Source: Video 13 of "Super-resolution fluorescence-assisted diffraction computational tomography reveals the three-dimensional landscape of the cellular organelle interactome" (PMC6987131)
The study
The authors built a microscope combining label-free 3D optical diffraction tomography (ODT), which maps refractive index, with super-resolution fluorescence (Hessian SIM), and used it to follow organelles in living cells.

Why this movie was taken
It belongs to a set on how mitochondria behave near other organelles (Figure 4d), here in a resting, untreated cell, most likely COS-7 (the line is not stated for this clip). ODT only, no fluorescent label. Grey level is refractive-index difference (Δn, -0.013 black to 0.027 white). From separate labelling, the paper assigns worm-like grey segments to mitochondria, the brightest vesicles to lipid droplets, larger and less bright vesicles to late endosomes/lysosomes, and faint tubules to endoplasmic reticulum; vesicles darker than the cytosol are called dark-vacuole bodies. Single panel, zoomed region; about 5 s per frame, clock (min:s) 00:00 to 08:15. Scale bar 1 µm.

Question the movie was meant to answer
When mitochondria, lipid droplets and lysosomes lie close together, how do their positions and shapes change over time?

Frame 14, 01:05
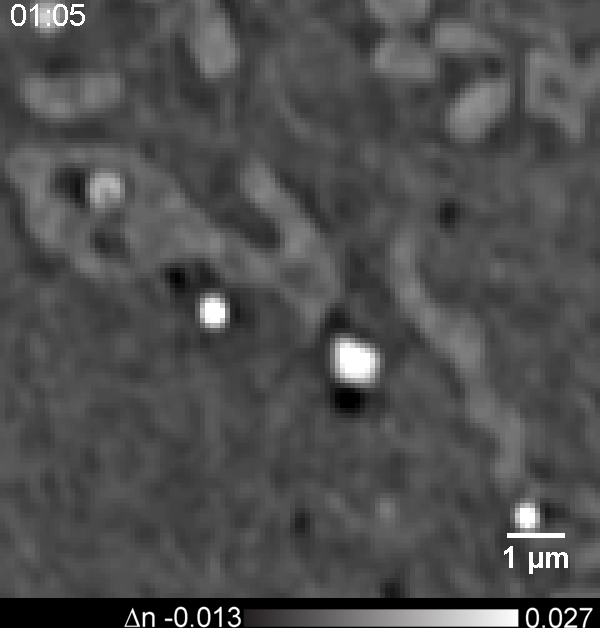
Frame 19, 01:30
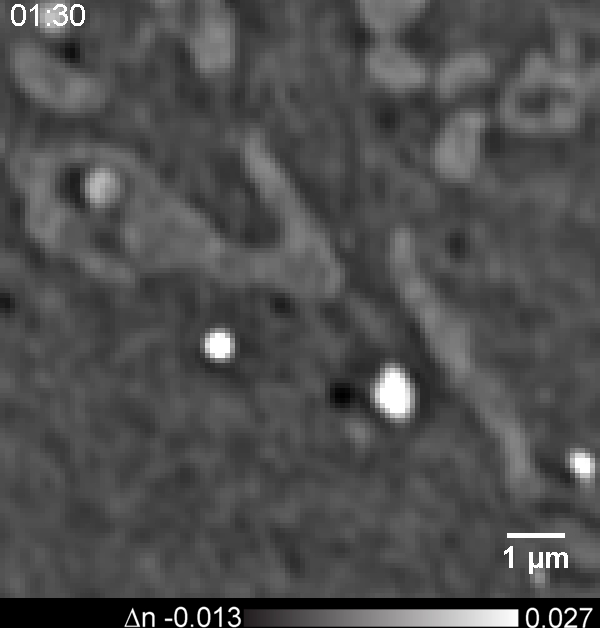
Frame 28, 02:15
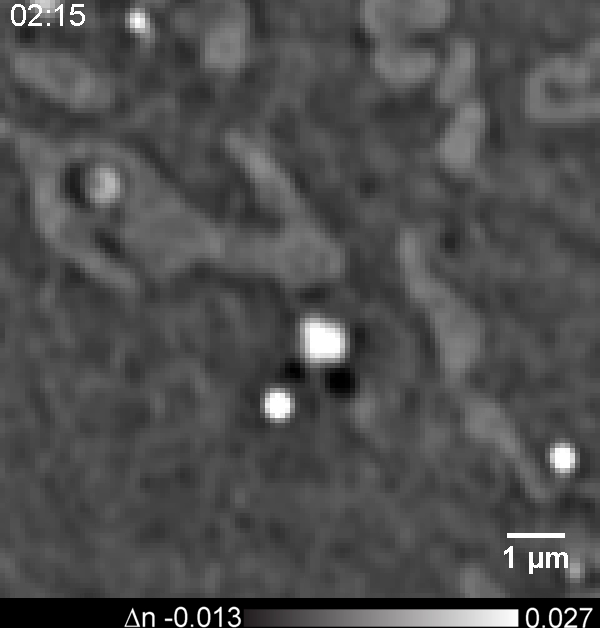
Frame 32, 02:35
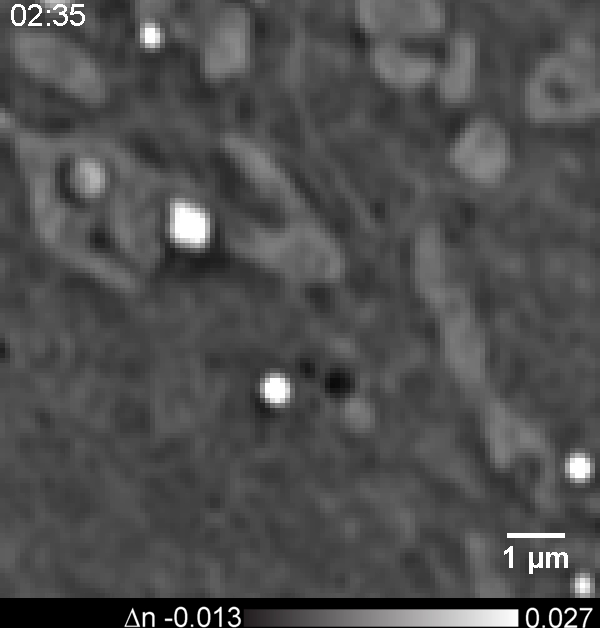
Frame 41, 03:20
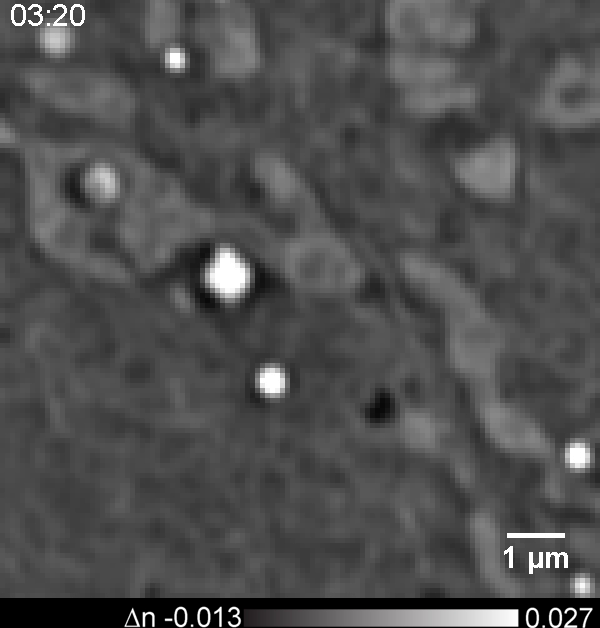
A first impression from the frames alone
One slow dark-vacuole body acts as a pivot that the larger droplet repeatedly revisits. Seen: a dark-vacuole body that drifts only slowly is met by the larger droplet in at least four bouts: about 00:55 to 01:30, around 02:05 to 02:15, 05:10 to 05:50 and 06:25 to 07:20. In the first and third it barely moves while the droplet goes around it, from one side to below to the other, with centres roughly 0.65 to 0.95 µm apart. Between bouts the droplet travels micrometres away and returns. The summary counted only two bouts. The body is visible when the droplet is far off (for example 02:45, 03:45), so it is not just the droplet's dark rim. Inference: it may mark a microtubule crossing or a preferred contact partner, with the droplet switching tracks there. Confined space could also cause repeated meetings.

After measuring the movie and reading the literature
Fat droplet repeatedly brushes a dark vesicle
In one cell, one fat droplet came close to one small watery vesicle in four spells, only one pair of which was separated by a real departure, and this is no more returns than simulated wandering gives; in the last spell the vesicle moved about a micrometre along with the droplet, so it is not a fixed pivot.

What cannot be settled comes first: there is one cell, one droplet and one vesicle, with no microtubule, ER or tether label, so the cause of the meetings is untested.

The dark-vacuole body (DB) is real. It stays dark with the droplet 3-4 µm away, and in contact it is far darker than the droplet's own rim. A single track follows it to frame 94, though it fades at frames 22-25 and jumps twice.

All four claimed windows are found: centre distance is below 1 µm in frames 11-20, 27-28, 63-71 and 76-89, 34 of 94 frames. But only one of the three gaps is a true departure (3.97 µm); in the others the droplet is never more than 1.44 and 1.32 µm away. With a 1.5 µm exit rule there are two encounters, so the summary's count of two was fair.

In contact the droplet slides back and forth over the upper side of the DB and never passes beneath it (0 of 34 frames), so it does not orbit. The DB is nearly still in bouts 1 and 3. In bout 4 it travels about 1 µm in company with the droplet, while the small droplet stays put; a fixed pivot or fixed crossing would not.

Returns are not clearly above chance: four bouts arise in simulated walks with P=0.06 and 0.28, two strict encounters with P=0.21 and 0.72. Dwell speaks the other way: it exceeds both walks (P=0.003 and 0.005). Shifting the tracks in time (P=0.29) and virtual positions (P=0.11) do not confirm that excess. Step correlation is 0.29 in contact and 0.20 apart; at longer lags it is higher in contact, but on few overlapping samples. The 0.7 µm spacing is what two touching spheres would give. I infer local wandering with steric sliding (65%), but a transient tether or shared carrier (25%) is not excluded. The free lane was not modelled.

Repeat visits by one droplet appear in 0 of 4 other movies opened. Video 23 shows sustained contact at 0.71-0.75 µm with a shifting angle.

The authors already report DB-droplet contacts and call DBs a possible hub (Fig. 5k-n). For this clip they discuss only droplet-mitochondrion and lysosome-mitochondrion events (Fig. 4d). Vesicles getting round other vesicles have been tracked before (PMC5482975). What is left as new is a description of one pair.

The deciding test is many DB-droplet pairs in 3D with microtubule and ER labels, compared with size-matched vesicles.

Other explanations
1. Transient DB-LD tether or shared carrier, as in the paper's hub idea: about 25%. For: long dwell, joint travel in 1 of 4 bouts, lasting contact in Video 23. Against: weak step correlation, dwell not confirmed by the time-shift control, spacing expected for any touching pair. Not excluded; no label to test it.

2. Microtubule crossing or track switching at the DB: about 5%. Untested, as no microtubules are visible. A fixed crossing does not fit the bout in which the DB travels (1 of 4).

3. Different vesicles in different bouts: about 5%. The track is continuous, but there is fading at frames 22-25, jumps at 13 and 73, and a second dark spot at about frames 26-32.

4. LD dark rim mistaken for a vesicle: rejected (<2%); the DB is seen with the LD 3-4 µm away and is darker than the rim in contact.

5. Stage drift as cause of the joint travel: rejected; the small LD moves only about 0.1 µm in frames 77-84.

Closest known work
Nearest: PMC6987131 (source, opened): the same organelles, DB as hub, lasting DB-LD contact. Left as new: only the description of repeated one-sided passes by one LD in one clip, with no evidence that returns exceed chance.

PMC5482975 (opened, passages): a vesicle meets and gets round another vesicle, with centre distance and 2D paths plotted; endolysosomes pass, pause, switch or reverse at microtubule crossings (citing Bálint 2013, which I did not open). Differs: endolysosomes and microspheres, microtubules imaged.

PMC10582609 (opened, passages): LDs alternate between confined and fast motion and contact mitochondria reversibly. Differs: partner is the mitochondrion, fluorescent probe, starved cells.

PMC6922317 (opened, passages): label-free refractive-index imaging of LDs and multi-organelle spinning. Differs: whole groups rotate; no DB-LD pair in the passages read.

PMC8908909 and PMC7769837 (abstracts only, not opened): LD contact sites; kiss-and-run versus anchored LD-mitochondrion contact.

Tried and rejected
Two earlier trackers swapped the droplets or failed and were discarded. Rim artefact: rejected by rim measurement and synthetic superposition. Returns above chance: not found. Full orbit: not found. Step co-movement as proof of a tether: inconclusive; near against far 0.29/0.20, 0.20/0.27, 0.06/-0.25, 0.21/-0.39 at lags 1, 3, 5, 7, few and overlapping samples. Constant spacing as proof of a tether: weak, since the reading flattens at short range. Not done: walks confined to the true mitochondria-free lane; walks keeping the measured time correlation; microtubule or tether test (no label).

